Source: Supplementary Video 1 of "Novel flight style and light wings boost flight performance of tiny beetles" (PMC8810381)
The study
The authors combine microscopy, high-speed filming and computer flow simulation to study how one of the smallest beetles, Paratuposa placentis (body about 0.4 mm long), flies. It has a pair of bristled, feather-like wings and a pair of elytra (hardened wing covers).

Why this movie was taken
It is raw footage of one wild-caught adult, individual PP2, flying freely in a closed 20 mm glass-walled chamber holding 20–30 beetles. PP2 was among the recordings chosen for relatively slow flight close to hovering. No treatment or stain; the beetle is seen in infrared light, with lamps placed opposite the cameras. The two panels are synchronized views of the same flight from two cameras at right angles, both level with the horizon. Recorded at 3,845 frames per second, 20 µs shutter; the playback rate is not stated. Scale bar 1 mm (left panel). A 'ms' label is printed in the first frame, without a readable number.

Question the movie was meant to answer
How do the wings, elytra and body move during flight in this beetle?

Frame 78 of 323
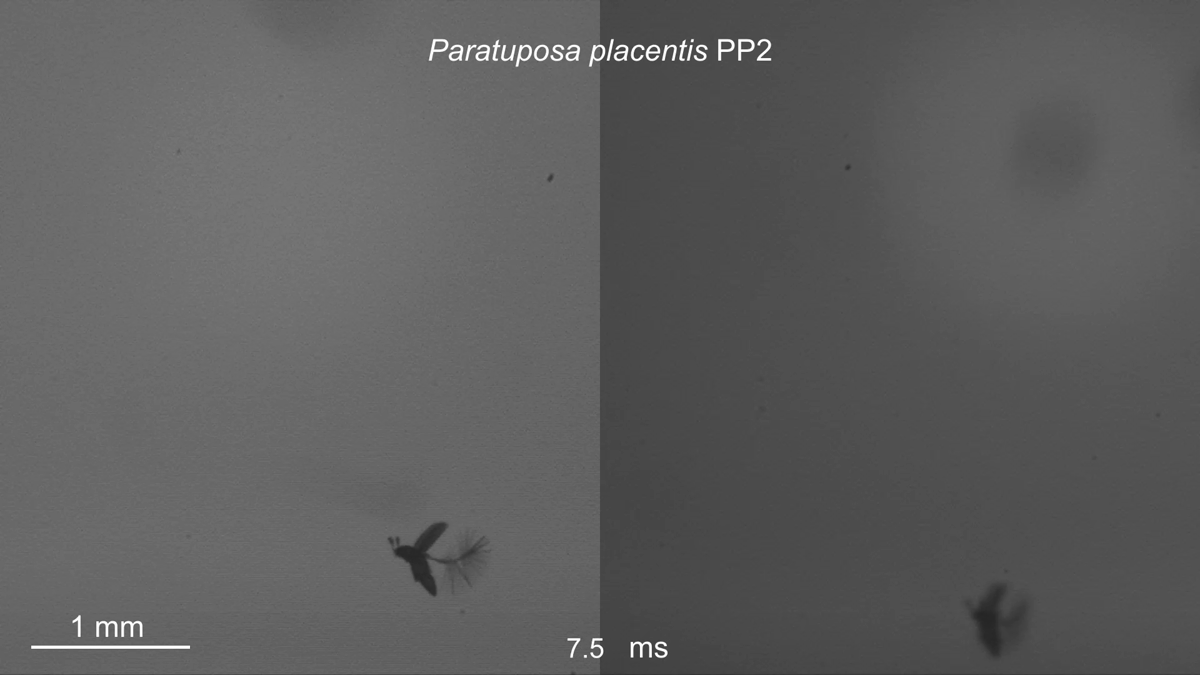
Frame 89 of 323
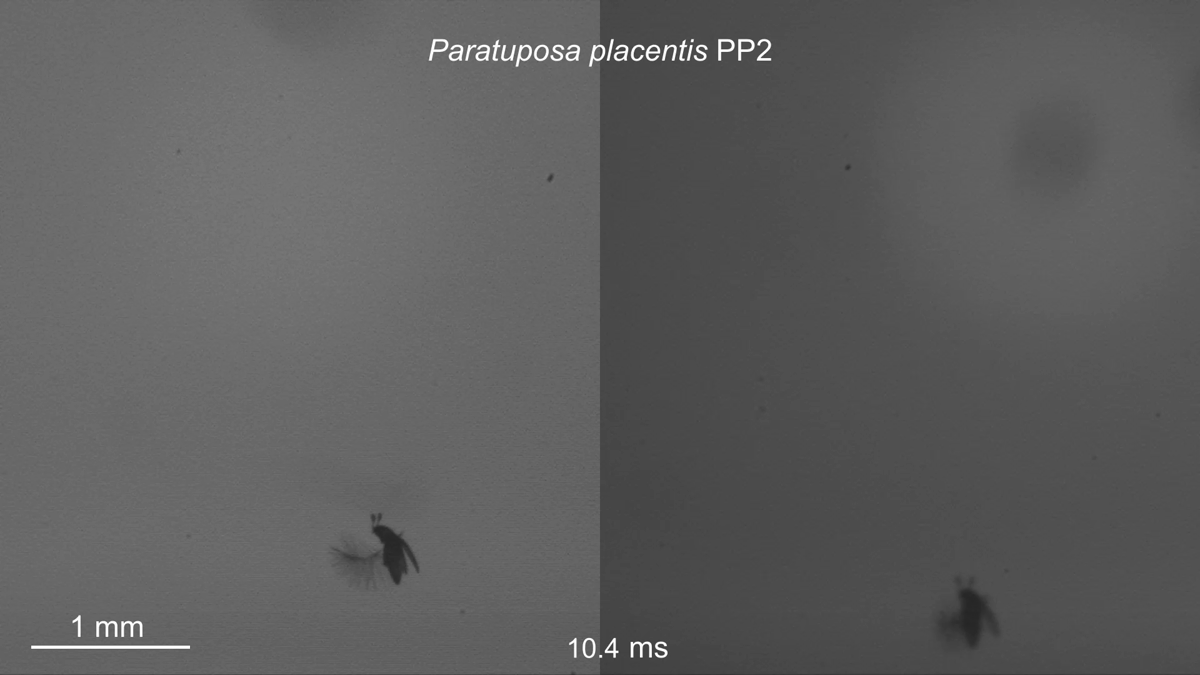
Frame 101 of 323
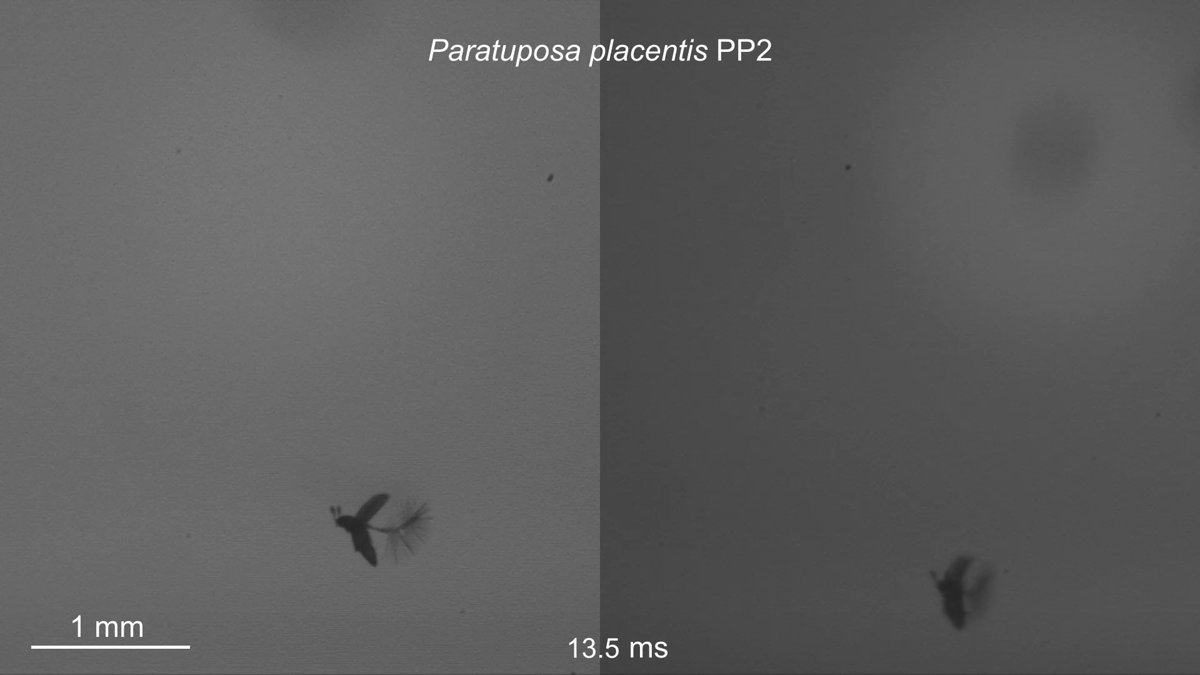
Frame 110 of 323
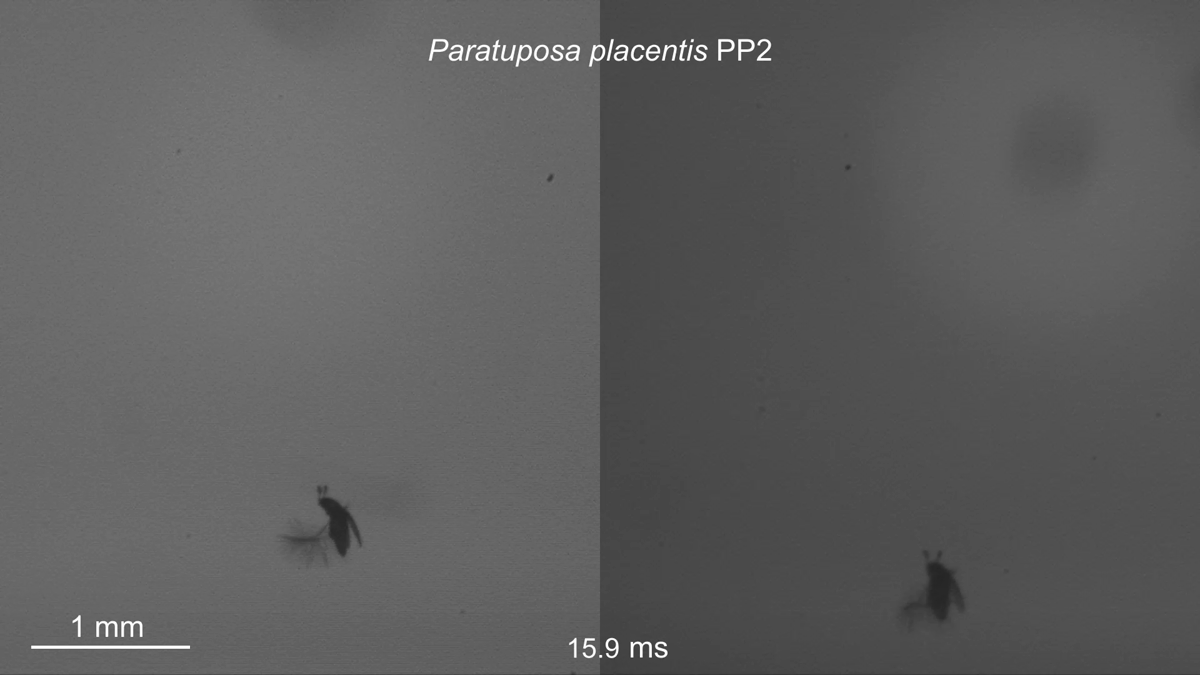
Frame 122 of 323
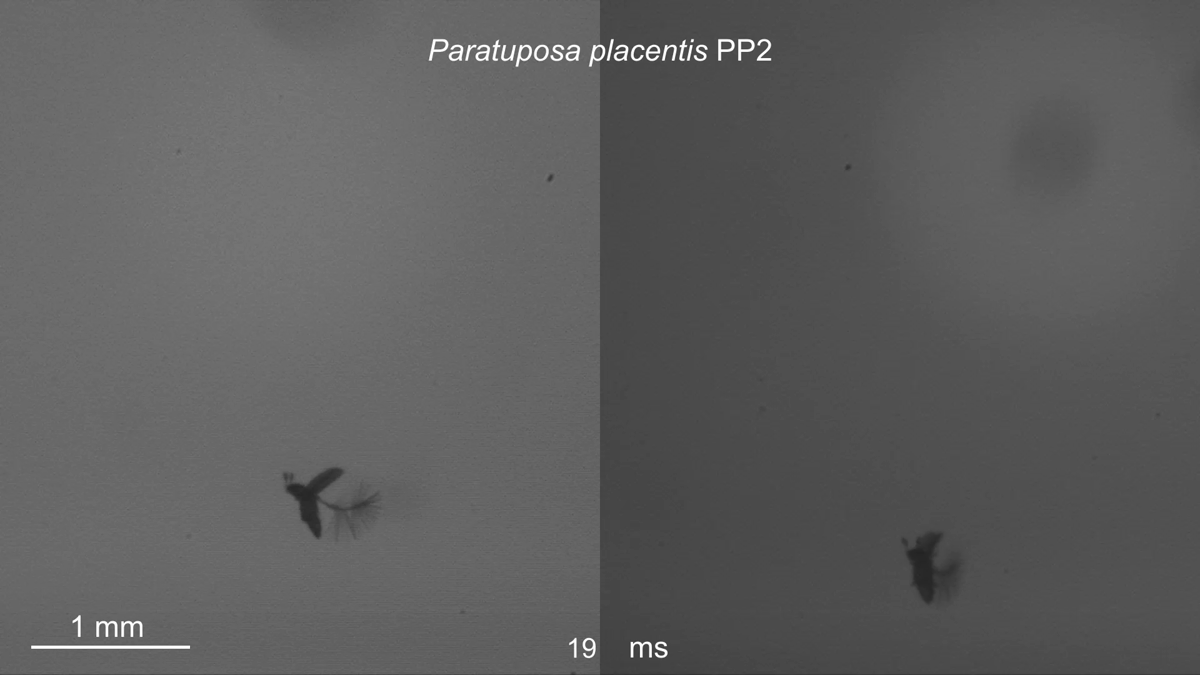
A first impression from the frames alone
Elytra beat once per wingbeat with a very large swing, opposite in rotation to the bristled wings. Seen: elytra are wide open (about 100° from the abdomen) whenever the wings are dorsal (frames 99, 122, 168, 211, 255) and nearly folded whenever the wings are ventral (frames 89, 110, 132, 177, 221, 243). The sequence holds in every beat. Known: larger beetles mostly hold the elytra open or beat them modestly. Inference: a stiff, probably heavier pair swinging against the wings would cancel part of the pitching recoil. Clearance for the wings explains the opening but not the near-closure on each ventral stroke.

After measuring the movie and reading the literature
Tiny beetle's wing covers swing to steady body
In one of the smallest beetles the hard wing covers open and close once per wingbeat, rotating opposite to the feathery wings, and the source paper already reports this and calculates that it brakes body rocking.

No one has been found to have flown this beetle with its wing covers fixed or removed, so the cause below rests on calculation. The movement itself is plain. The hard covers open and close once in every wingbeat, against the bristled wings. With the wings behind the back the covers stand about 94-100° from the abdomen in PP2; with the wings in front of the belly they are down to about 50°, with a minimum near 40°. Across four individuals this happens in 30 of 32 tracked beats, and the covers turn opposite to the wings at the downstroke in 31 of 32. The exceptions are two PP12 beats where the tracker slipped; the frames show the usual cycle.

The link is tight in PP2: correlation 0.95 in step, near zero a quarter beat off and -0.96 half a beat off. It is weaker in PP5 and PP12 (0.67 and 0.66), where tracking is poorer. The frequency found, 172.7 Hz, matches the published 171.0 Hz. Repeated or compressed frames do not explain it.

One detail needs toning down. The covers do not nearly fold: none of the 14 beats in the two best-tracked flights falls below 25°. These are flat projections; the paper's two-camera reconstruction gives a deviation swing near 100° (read from the plot).

The reader's explanation, a heavy pair swinging against the wings to limit pitching, is the paper's own. The abstract calls the elytra inertial brakes, a titled section describes their large swing, figures plot the angles and the torques. Each cover weighs about seven times a wing. In all four individuals the computed body pitch is much larger without the covers, 70-77° against 28-36° with them and 25-33° measured. That nearly reproduces the mass-resolved test the reader asked for, and the outcome goes the reader's way.

Limits remain. The load resisted is mainly air force on the wings, not recoil from their mass. The calculation keeps wing forces unchanged when the body moves differently, and in PP2 it overshoots the measured pitch by about 7°. Room for the dorsal clap, or a shared thoracic drive, may also shape the timing; both are inference and untested. Lift from the covers is close to zero in the simulations.

A later review repeats the brake result. The finding is real, but nothing in it is new beyond the source paper, so it scores low.

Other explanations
1. Clearance for the dorsal clap: may contribute to opening (about 50% as a partial cause), but does not by itself require closure on every ventral stroke. Compatible with the brake. Untested.
2. Passive or shared thoracic drive: may set the timing (about 40%), with braking as a consequence. In-phase coupling fits (r = 0.95 at zero lag in PP2); no muscle or hinge data seen. Untested.
3. Lift from the elytra: under 5%. Mean vertical elytral force is close to zero in 4 of 4 individuals in the simulation (text).
4. Projection or body-pitch artefact: under 2%. Angle taken relative to the body; rocking of about 20° is much smaller than the lab-frame elytral turn of about 70° in PP2; the paper's two-camera reconstruction shows the same.
5. Repeated frames, encoder or camera aliasing: under 1%.

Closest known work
Nearest: PMC8810381 (source, opened): same individual, movement and explanation. What is left as new: nothing in the observation or mechanism; only my per-beat count.
PMC9975656 (opened at passages): 2023 elytra review repeating the ptiliid 'inertial brakes' result; says most beetles hold the elytra extended laterally in flight, Priacma moves them actively.
PMC11727282 (opened at passages): rhinoceros beetle; elytra and hindwings start the downstroke together, limited elytral amplitude; concerns lift and vortices, not pitch.
PMC12403095 and PMC7547253 (searched within for elytra/elytron, no match).
PMC7536412 (search result only, not opened): ptiliid wing folding.

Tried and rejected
Angle scheme centred on the thickest point of the silhouette: dropped, point jumped. Elytron direction from its last part: noisier, gives a smaller range in PP2 (51-90°, 5th-95th percentile) because both elytra overlap the abdomen. Body-angle phase in PP5 and PP12: not used; in PP5 the body-angle peak came out at 383 Hz, twice the wingbeat, with visible fit failures. Weaker correlations in PP5 and PP12 (0.67 and 0.66, half-beat -0.68 and -0.45) partly reflect tracking failures, checked by eye only for PP12 frames 134-172. PP2 frames 58-61 are tracking failures. 'Nearly folded' rejected (0 of 14 beats below 25° in PP2 and PP4).

